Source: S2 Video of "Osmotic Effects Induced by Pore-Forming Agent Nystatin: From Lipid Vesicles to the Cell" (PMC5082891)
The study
The authors add nystatin, an antifungal that makes small size-selective pores in membranes, to cultured Chinese hamster ovary (CHO) epithelial cells. They follow cell shape, volume and membrane integrity, and compare the cells with giant lipid vesicles and an osmotic model.

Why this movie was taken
It shows living cells under high nystatin. Single-panel brightfield, 60x objective, 37°C; no fluorescent marker. The authors call the large, nearly spherical treated cells "cell-vesicles"; one is near the centre, with parts of others at the edges. The concentration for this movie is not stated; a related still-image figure used 400 µmol/L. Brightfield was recorded at 1 frame per second, but the file's frame interval is not confirmed. 17 frames; no clock or scale bar.

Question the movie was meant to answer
What happens over time to the outline, size and contents of a cell-vesicle at high nystatin, and how quickly?

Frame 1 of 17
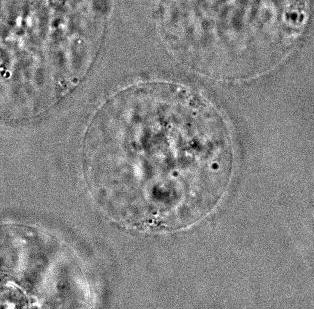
This is a Chinese hamster ovary cell that has already become a "cell-vesicle": a plasma membrane stretched around diluted cytoplasm and organelles. A healthy CHO cell holds its volume by pumping out the Na⁺ that leaks in (Na⁺/K⁺-ATPase), which offsets the osmotic pull of its trapped proteins and other large solutes. Nystatin binds membrane sterol, cholesterol in these cells, and forms pores that pass small ions but hold back larger solutes. Once the pores outrun the pumps, salt enters, water follows, and the cell swells, using up membrane folds and pulling free of its cortex.

The central cell appears to be late in that process. Its outline is nearly circular, thin and smooth, with no protrusions or obvious blebs, as expected of a membrane under internal pressure. Its granular organelles gather mostly toward the middle, leaving a pale margin almost as featureless as the medium; since contrast here comes from refractive index, that margin is probably dilute cytosol. The small, sharp, dark bodies are probably lipid droplets or vesicles, and the rounded body in the lower half may be a nucleus or a vacuole. The neighbours are similarly rounded. The membrane outline looks continuous, so the movie tests whether it keeps stretching, leaks gradually or ruptures.

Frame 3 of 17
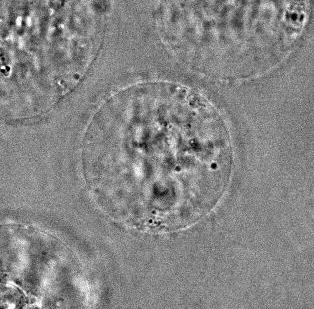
The central cell-vesicle holds its volume and its membrane barrier over this short interval. Its outline stays closed and nearly circular, with no size change beyond frame-to-frame variation. Salt and water may still be entering, but too slowly to show here, so this stretch cannot separate slow swelling from a pause.

The contents are less still. A small dark granule above the rounded body shifts a little and blurs briefly, probably moving in depth, while the larger granule near the membrane barely moves. In the neighbour beside it, small granules near the membrane also shift and change in sharpness. Such small, local displacements fit thermal jostling in diluted cytosol, although three frames cannot exclude motor-driven movement.

The central organelle mass and the rounded body keep their arrangement, so they are probably still held by remnants of cytoskeleton or a connected membrane network. Nothing streams toward one point on the membrane, as an open tear would be expected to cause.

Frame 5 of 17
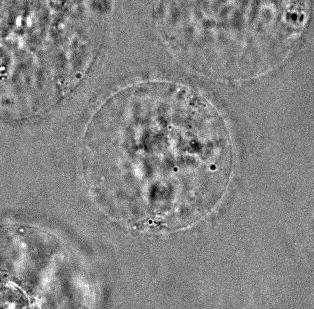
The central cell-vesicle keeps both its size and its membrane barrier. On the side away from the large dark granule, the membrane line is hard to follow in this frame, but that stretch has been the faintest part of the outline since the start. Its fading here is within the ordinary frame-to-frame variation, so it gives no good evidence of a fold or tear; the pale margin there probably differs little from the medium in refractive index.

A large opening would probably release pressure and carry cytosol outward. Instead the outline stays round and no organelles escape. The large granule makes a small excursion away from the nearby membrane and comes back, a movement of about one percent of the cell's width, while the granule at the lower membrane stays almost in place. That difference suggests some contents are freer than others, and a to-and-fro step fits thermal jostling better than flow. Swelling remains too slow to detect over this interval, or has paused.

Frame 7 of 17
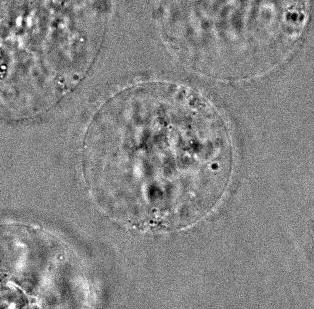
The central cell-vesicle still holds its volume and contents. Its membrane remains a thin, closed, nearly circular curve with an unchanged diameter, as expected if tension is spread evenly around it. Nystatin pores themselves are far too small to see, so an intact outline does not mean the membrane is closed to salt.

Inside, one of the two larger dark granules, above the rounded body, fades to a blur within a single frame and is gone from view here. No trail leads to the membrane, so it probably moved out of the focal plane rather than leaving the cell. The other wanders by no more than about one percent of the cell's width around the same place, which favours random jostling in thinned cytosol over steady flow. The central organelle mass stays in place, so it still appears tethered or crowded together.

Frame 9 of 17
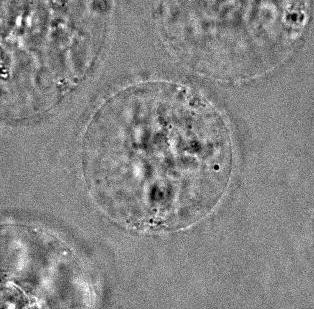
The central cell-vesicle is still sealed and holding its size, and its membrane stays smooth and nearly circular. Its diameter has stayed the same to within about 0.1% since the first frame, so any net salt and water entry has changed its volume by less than about 0.5%: swelling has either stalled or become very slow. Constant size does not mean low tension, because a taut membrane can carry pressure with almost no visible stretch.

Its interior still shows two levels of mobility. The large granule in the pale margin ends slightly nearer the membrane, a displacement small enough for thermal motion, while the granules at the lower membrane keep their grouping and are probably still attached or crowded. Dark material in the rounded body now appears as separate patches, perhaps because the body has turned or moved in depth; this does not settle whether it is a nucleus or vacuole.

The neighbour beside it, up and to the left, keeps its outline too. Its fine internal texture flickers by about as much as in earlier intervals, which fits continued jostling of granules rather than loss of cytosol.

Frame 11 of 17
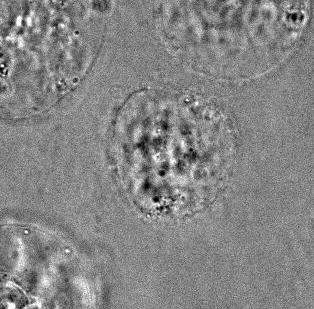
The central cell-vesicle ruptures. After holding its size through frame 10, it collapses within one frame interval, about a second if the file kept the recording rate. The neighbours keep their size, so this is not a focus change. Its mean diameter falls by roughly 10-12%, a quarter to a third of its volume if it stayed near-spherical, which is far too sudden for ion pumping. It swelled no further beforehand, so the membrane probably gave way at a steady tension, and pressure has probably driven dilute cytosol out through an opening much larger than a nystatin pore.

The membrane, taut until now, turns broken and ragged, with a smooth arc surviving on one side; part of the raggedness may come from the shrunken cell's widest level leaving the focal plane. Bilayers generally stretch only a few percent before tearing, so elastic recoil alone cannot explain the lost surface; the membrane has probably folded or shed pieces. The pale margin opposite the large granule collapses most, but no visible jet locates the tear. That granule disappears, expelled or out of focus, while most organelles stay clustered, supporting a tethered mass. The granule above the rounded body, lost from view earlier, was back in frame 10, which shows it had only changed depth.

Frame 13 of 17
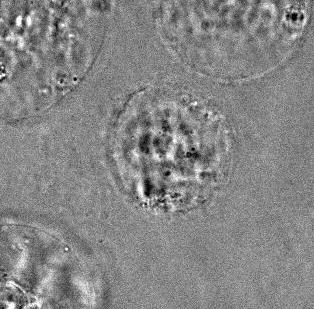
The ruptured cell is still losing volume, but ever more slowly. Most of its shrinkage came in the single-frame collapse; since then its lower edge and the edge beside the vanished large granule have crept further inward, each step smaller than the last. It is now roughly 14% narrower than before rupture, so up to another tenth of its original volume has probably left since the collapse. That decay fits outflow through a tear that stays open while the remaining tension runs down, perhaps helped by recoil of the membrane or of what is left of the cytoskeleton.

The surviving smooth arc, on the side toward the upper-left neighbour, stays in place while the opposite side retreats, so it may be anchored. Elsewhere faint, partly doubled contours suggest folds. In lipid vesicles, tension-driven pores can reseal within a second and swelling then resumes (PMC4197780). Here there is no reswelling yet, and continued shrinkage suggests the hole did not close at once.

The organelles stay together instead of draining out, strengthening the case for a tethered or entangled mass. It still rearranges: a dark elongated body sharpens near the lower membrane and the granules beside it spread, probably as the remnant settles or tilts. The neighbours remain large and round, so rupture probably depends on each cell's own tension and weak points.

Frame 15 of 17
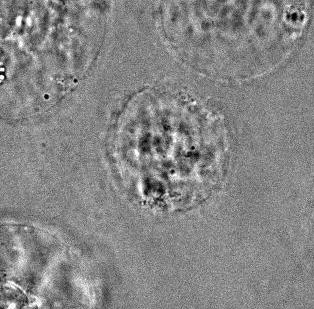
The ruptured cell has almost stopped shrinking. Its edge creeps in by only another one or two percent, leaving it about 15% narrower than before rupture, equivalent to roughly 40% of its volume if near-spherical. The driving pressure is therefore nearly spent, or the tear has closed. If it has resealed around trapped macromolecules, osmotic swelling could resume. Yet swelling was undetectable even before rupture, so a few steady frames cannot distinguish a resealed membrane from an open one.

The lower boundary now shows a smoother, more continuous curve, while the opposite flank keeps faint doubled contours. The curve may be membrane relaxing into a rounder shape, or just entering focus; the doubling fits slack folds, though defocus fringes can look similar.

Small dark specks now lie in the medium between the remnant and the upper-left neighbour, where the open gap held none as distinct before rupture. They may be granules released through the tear, although drifting debris is possible.

The organelle mass still holds together. The dark elongated body near the lower membrane broadens as the remnant tilts or resettles, and a granule near the center shifts slightly. Another granule appears near the flank for one frame, then fades, probably crossing the focal plane. The intact upper-left neighbour's granule turns from bright to dark, also fitting motion in depth, so such jostling needs no rupture.

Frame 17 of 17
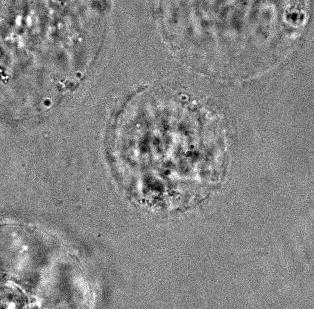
The ruptured cell stays at its reduced size to the end, neither reswelling nor draining further within the uncertainty of its edge. Its membrane flank on the side toward the upper-left neighbour reads as a smooth curve, with a second faint contour still inside it. The slack membrane may be rounding up around the remnant, perhaps after resealing, but a change in focus could look the same.

The organelle mass keeps its arrangement, and the dark body near the lower membrane stays put. A central granule shifts slightly toward it, and a small ring-like body sharpens among the granules at the upper edge: a defocused granule or a small membrane vesicle. More dark specks lie in the medium between the remnant and the two left-hand neighbours, and none is distinct on the remnant's other side. They fit material released toward the flank that retreated most, though that remains a guess.

The neighbours remain swollen and intact, their granules still jostling. Overall, this cell-vesicle failed abruptly rather than leaking away gradually: a stable outline before, most of the collapse within one frame interval, then a short tail of slower shrinkage that has now died out. Whether the tear closed remains unresolved.

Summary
Nystatin's small pores let salt into a CHO cell faster than its pumps remove it, while trapped macromolecules hold water inside, so the cell swells. That swelling came before this movie. From frames 1 to 10, the central cell-vesicle held a nearly circular, smooth outline, its diameter constant to within about 0.1%, its granules jostling around a stable organelle mass.

Between frames 10 and 11 it collapsed: mean diameter fell by roughly 10-12%, a quarter to a third of its volume if near-spherical. This is best explained by a tear far larger than a nystatin pore, through which pressure drove out dilute cytosol. It then shrank more and more slowly until about frame 15, ending roughly 15% narrower, about 40% less volume, with a ragged, partly doubled edge and most organelles still clustered. The neighbours remained swollen.

If the file kept 1 frame per second, the movie spans about 16 seconds, with the main collapse 9–10 seconds after the start and the slower tail lasting a further 4 seconds or so. The interval is unconfirmed.

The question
The movie answers this partly. It clearly shows abrupt failure: steady size and a closed outline (frames 1–10), collapse within one frame interval (frame 11), a decaying tail of shrinkage (frames 12–15), then a smaller, irregular remnant of steady size (to frame 17). Most large contents stay together; the lost volume implies escape of cytosol, though no jet is visible.

It does not show how the cell swelled, how tension built up, where the membrane tore or whether it resealed. The main collapse took at most one interval, about a second only at the assumed rate. The paper's companion movie, captioned as a slow rupture with leakage, shows another cell-vesicle with the same pattern: steady size, a drop within one interval, then a shorter tail to a diameter about 16% smaller, with a smooth outline kept. So this is not unique to one cell, but two selected cells without an untreated control cannot establish how commonly or when high nystatin causes rupture.

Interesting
1. The collapse was lopsided. The membrane near the large granule barely moved at first, while the opposite flank and lower edge retreated; during the slow tail, the lower edge and the granule side crept in while the arc toward the upper-left neighbour stayed put. The tear may lie on the flank that retreated first, or parts of the membrane may be anchored. The asymmetry is fairly certain, its cause is not. Fast imaging with membrane and adhesion labels would test this.

2. Granules at the lower membrane appear to move inward with it, and the organelle mass survives the outflow. Remaining cytoskeleton or connected membranes may hold them. I am moderately confident of this retention. Labelling actin, microtubules and ER, or depolymerising filaments beforehand, would test the tether.

3. From frame 13 onward, small dark specks lie in the medium between the remnant and its left-hand neighbours, on the side that retreated most. None as distinct lies in that open gap in frames 1–10, and none appears on the other side afterwards. They could be expelled granules or drifting debris; my confidence that they came from the cell is low to moderate. Prelabelled lipid droplets and lysosomes, plus a cytosolic dye, would show what escapes and whether leakage stops.

